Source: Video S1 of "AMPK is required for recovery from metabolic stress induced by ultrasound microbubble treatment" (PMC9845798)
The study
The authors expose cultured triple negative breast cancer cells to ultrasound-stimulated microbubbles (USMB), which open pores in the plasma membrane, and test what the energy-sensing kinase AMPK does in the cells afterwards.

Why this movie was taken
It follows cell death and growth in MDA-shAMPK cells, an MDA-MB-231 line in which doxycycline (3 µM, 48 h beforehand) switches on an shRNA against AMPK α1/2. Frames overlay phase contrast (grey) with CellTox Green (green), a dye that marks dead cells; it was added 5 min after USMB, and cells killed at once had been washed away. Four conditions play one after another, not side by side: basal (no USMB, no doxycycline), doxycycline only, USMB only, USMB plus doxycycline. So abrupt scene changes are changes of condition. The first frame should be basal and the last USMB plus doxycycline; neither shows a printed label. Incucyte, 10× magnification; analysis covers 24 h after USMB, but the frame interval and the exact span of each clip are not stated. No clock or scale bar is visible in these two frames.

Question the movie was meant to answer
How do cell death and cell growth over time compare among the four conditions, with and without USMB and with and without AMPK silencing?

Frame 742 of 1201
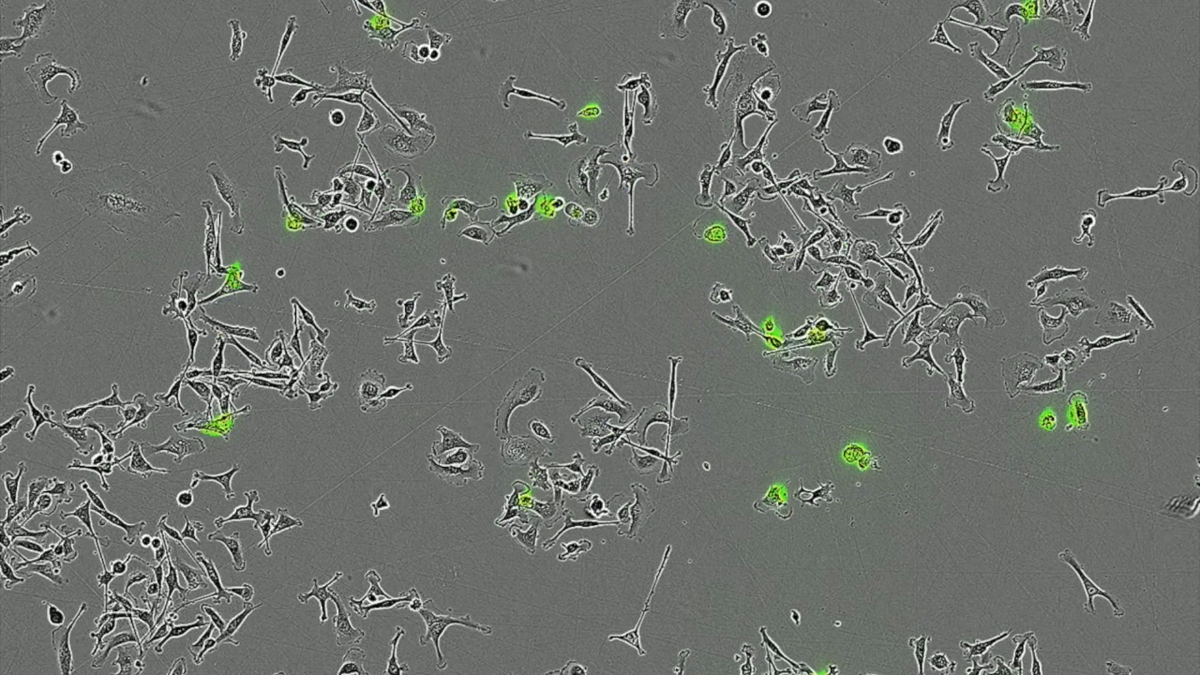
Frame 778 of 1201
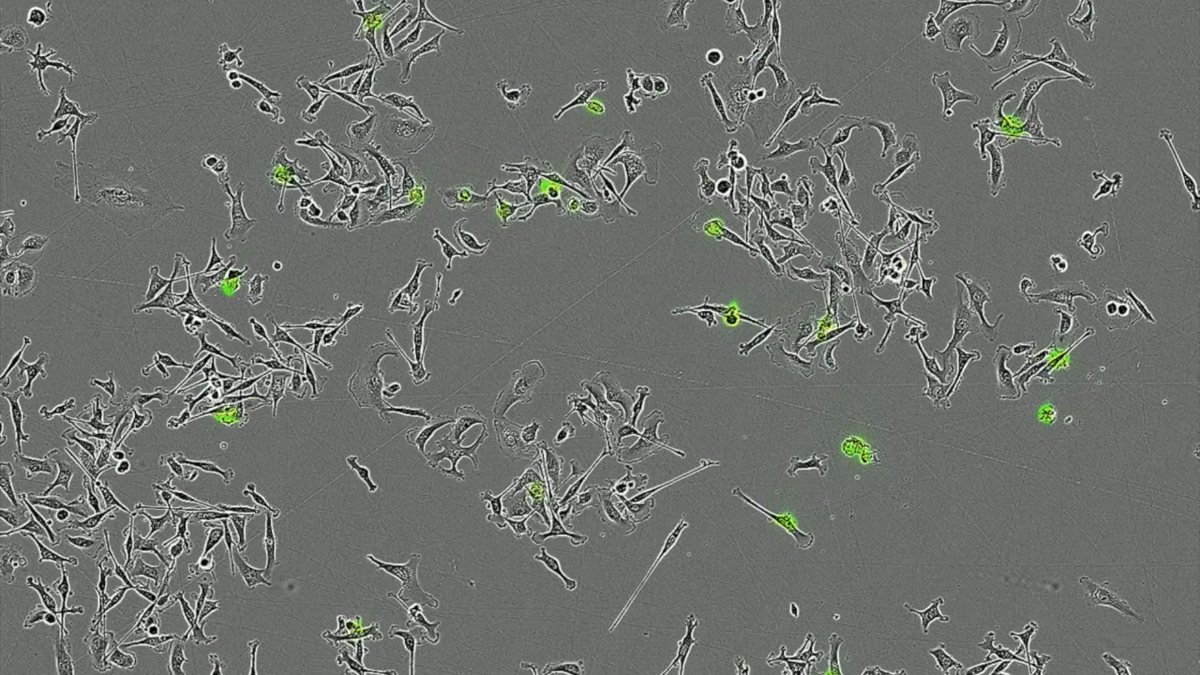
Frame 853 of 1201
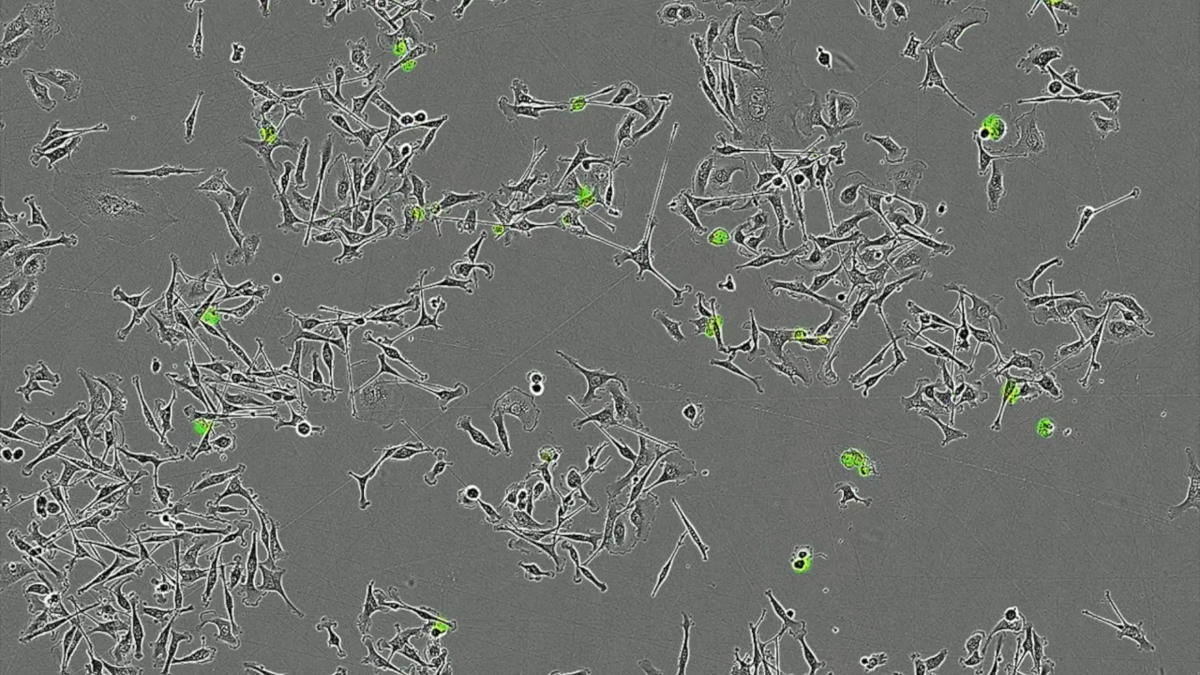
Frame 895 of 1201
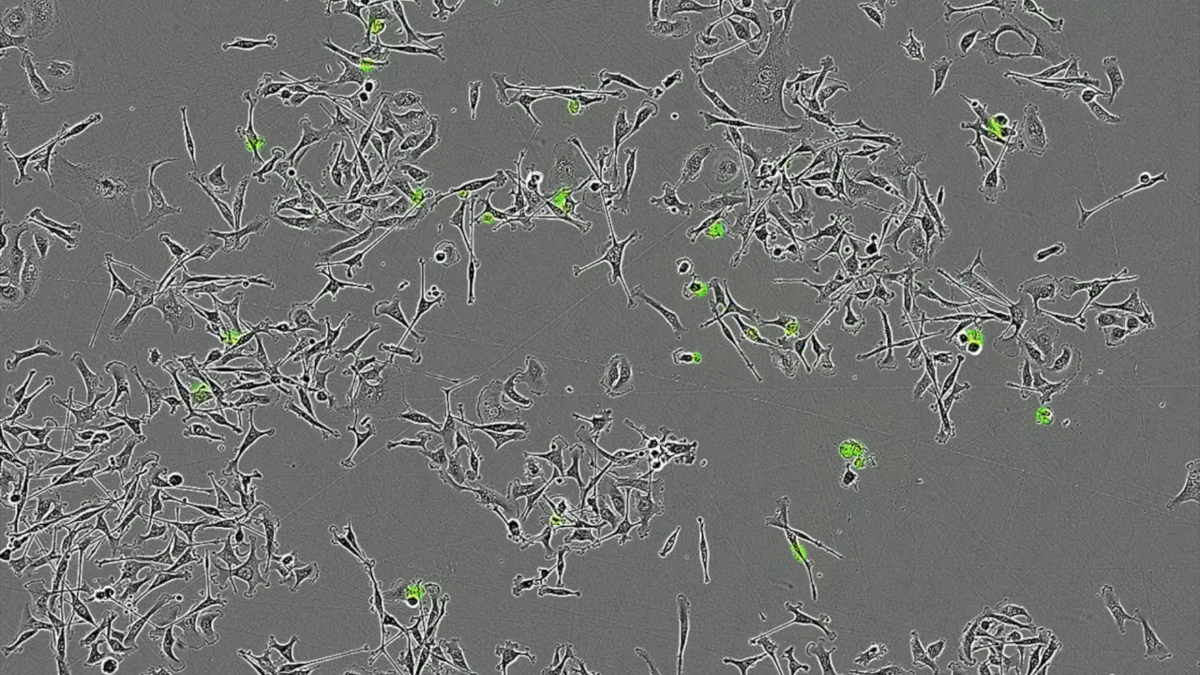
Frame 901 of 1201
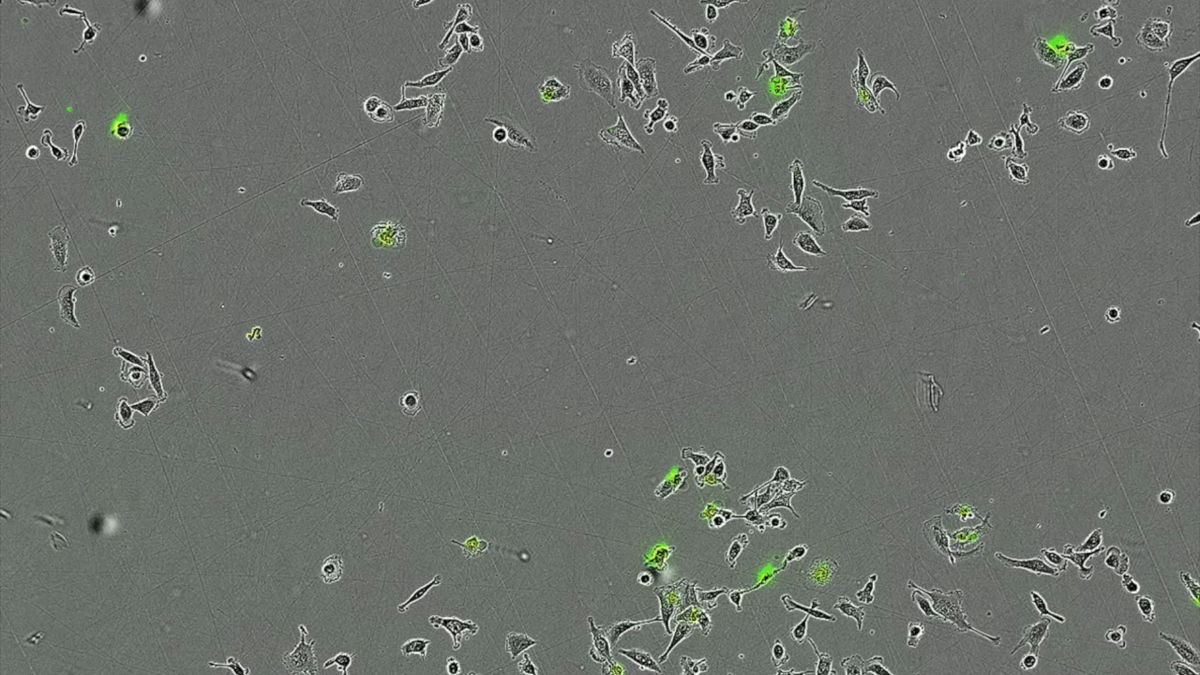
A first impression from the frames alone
A living cell carries stained dead material through an apparent division. Seen: an elongated cell with a stained patch crawls away from the anchored corpses (742-787), shortens (821) and becomes two rounded, mostly unstained bodies beside the stain (853-856). These give way to two crossing spindle-shaped cells with the patch still on them (890-895). Inference: cargo from a dead neighbour stays bound through mitotic rounding and probably goes mainly with one daughter or lies where the daughters cross. If so, the debris of USMB-killed cells passes to proliferating survivors. A resealed, dye-stained survivor is less likely because the rounded bodies look largely unstained.

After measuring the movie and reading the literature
Living cell divides while carrying a corpse fragment
In one clear case, a live breast cancer cell picked up a dye-stained piece of a dead neighbour, crawled away with it and divided beside it, and one daughter kept it; three less clear cases, one without ultrasound, look similar.

What cannot be settled comes first: the movie has no membrane or live nuclear label, so surface versus interior and any effect on the cell are untested. Of four divisions with attached stain, only one clearly passes the test that the dividing cell is itself unstained.

That one is the reported cell, and it is convincing. In the USMB-only clip, an unstained spindle cell touches a CellTox-positive fragment (604), merges with it, and by 682-727 drags a green disc lying partly outside its own outline. The disc travels up to 120 px with the cell while the anchored corpse moves 8 px net. At 844 the cell is a dark sphere with the disc beside it; at 847-853 there are two bodies, and by 868 two spindles. No second cell enters. At matched darkness the sphere has a green chroma of 4-5, against 35-55 in the corpse; 271 round bodies far from stain have a median of 2.0 and a maximum of 5.0. So the cell is not a stained survivor, although it sits at the top of the unstained range, probably through spill. At 853 the daughters read 18-23, because green then overlaps one or both of them; this weakens the test at that time point. Afterwards the disc lies within 3.7 px of one daughter in 9 of 9 time points, and 15-19 px from the other wherever she was detected.

The repeats are suggestive only. Two USMB+dox cells and one dox-only cell round and split with attached stain. One (1084) is unstained at one time point and overlapped at the next; the other two read 15-47, overlapping corpse values, so a stained cell or overlying debris cannot be separated. Round bodies lie near stain about 2.5 times more often than at shifted positions (47 against 18.5 of 2,521 points), so chance accounts for roughly 40% of such coincidences. The dox-only case and a moving basal lump argue against dependence on USMB without proving it absent.

The source paper does not mention this; its figures treat CellTox-positive objects as dead cells normalised to confluence, and its wash leaves about 2% dead cells. One implication, not measured, is that some counted green objects are old debris riding on live cells.

MDA-MB-231 cells are known to engulf dead cells of their own kind, and single cargo going to one daughter is known in macrophage-like cells. What is left as new is one live example combining the two. One lump must go to one daughter, so this is not evidence of sorting. Verdict: observation confirmed; debris carried through division supported for one cell; a general, USMB-specific or inheritance meaning is not supported.

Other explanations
1. Dye-stained survivor (own nucleus stained). For this cell about 4%: at 844 its chroma is 4-5 against 35-55 for a corpse at matched darkness, and the disc trails outside the outline. Against my reading: 18-23 in the daughters at 853. For two repeats this rival stays open (USMB+dox 961-964: 24-47; dox 565-568: 15-39, overlapping the corpse range).
2. Two cells that met: about 1%; one isolated cell rounds and splits, and the small neighbour stays separate.
3. Channel misregistration: about 2%; the disc moves for 42 time points while the corpse stays put.
4. Internalised cargo (cannibalism): about 20% at division, more possible afterwards; no rim round the lump is visible.
5. Debris lying where the daughters cross: about 2%; it is on the steep daughter in 9 of 9 time points and about 15-19 px from the other.
6. Chance proximity in the repeats. A round body lies within 18 px of stain in 47 of 2,521 track points, against a mean of 18.5 after shifting positions by 60 px; by track, 23 of 63 against 9.75 (summed). So about 40% of such coincidences are expected by chance, and round bodies are not all mitoses.

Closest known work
Nearest: PMC9818278 (opened): MDA-MB-231 and MCF-7 engulf heat-killed cells of their own kind (1.9% cell-in-cell for MDA-MB-231). Same parental line; fixed images of full engulfment, nothing on division found in the passages read. Left as new: a live record of one such cell dividing with attached debris that stays with one daughter.
PMC2535564 (opened): dividing macrophage-like cells pass a single fused phagosome of yeast to one daughter, beads by chance. Same all-or-none logic; internal microbial cargo.
PMC3312890 (opened): astrocytes gather corpses, attached first and engulfed later (35% inside at day 1, 70% after two more days). No division in the passages read; astrocytes do not migrate.
PMC6695441 (opened): necrotic-cell uptake by normal cell lines; no mitosis found in the passages read.
PMC5505699 (opened): mitosis-driven entosis, where the dividing cell is the one engulfed; different.
PMC2360754, PMC3344932 (not opened, abstracts): DNA transfer after uptake of apoptotic bodies; uptake is not shown here.

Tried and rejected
My first stain control was not matched for darkness, and its neighbour box was poor: no dark pixels at 844, and a 90th percentile of 58.7 at 853 from nearby corpse stain. Replaced by matched bins and 271 distant round bodies.
Applying the test to the repeats went against a broad claim: USMB+dox 961 gives 27.5 / 34.0 / 42.5 and 964 gives 24.5 / 38.0 / 47.0; dox 565 gives 27.5 / 35.5 / 39.0 and 568 gives 15.0 / 28.5 / 19.0; USMB+dox 1084 gives 4.0 / 6.0 / 10.5 but 1087 gives 17.0 / 32.5 / 37.8. Stain overlying a body and stain inside it cannot be told apart there.
A further rounding (USMB+dox 1057-1069) shows no clear split and is not counted.
Carrier-specific digestion: not supported, since the corpse also fades.
Displacement above 40 px occurs in 15/30 (USMB), 14/23 (USMB+dox), 2/2 (dox) and 6/8 (basal) tracks, but tracks in crowded fields can switch objects, so this is not a carriage rate.

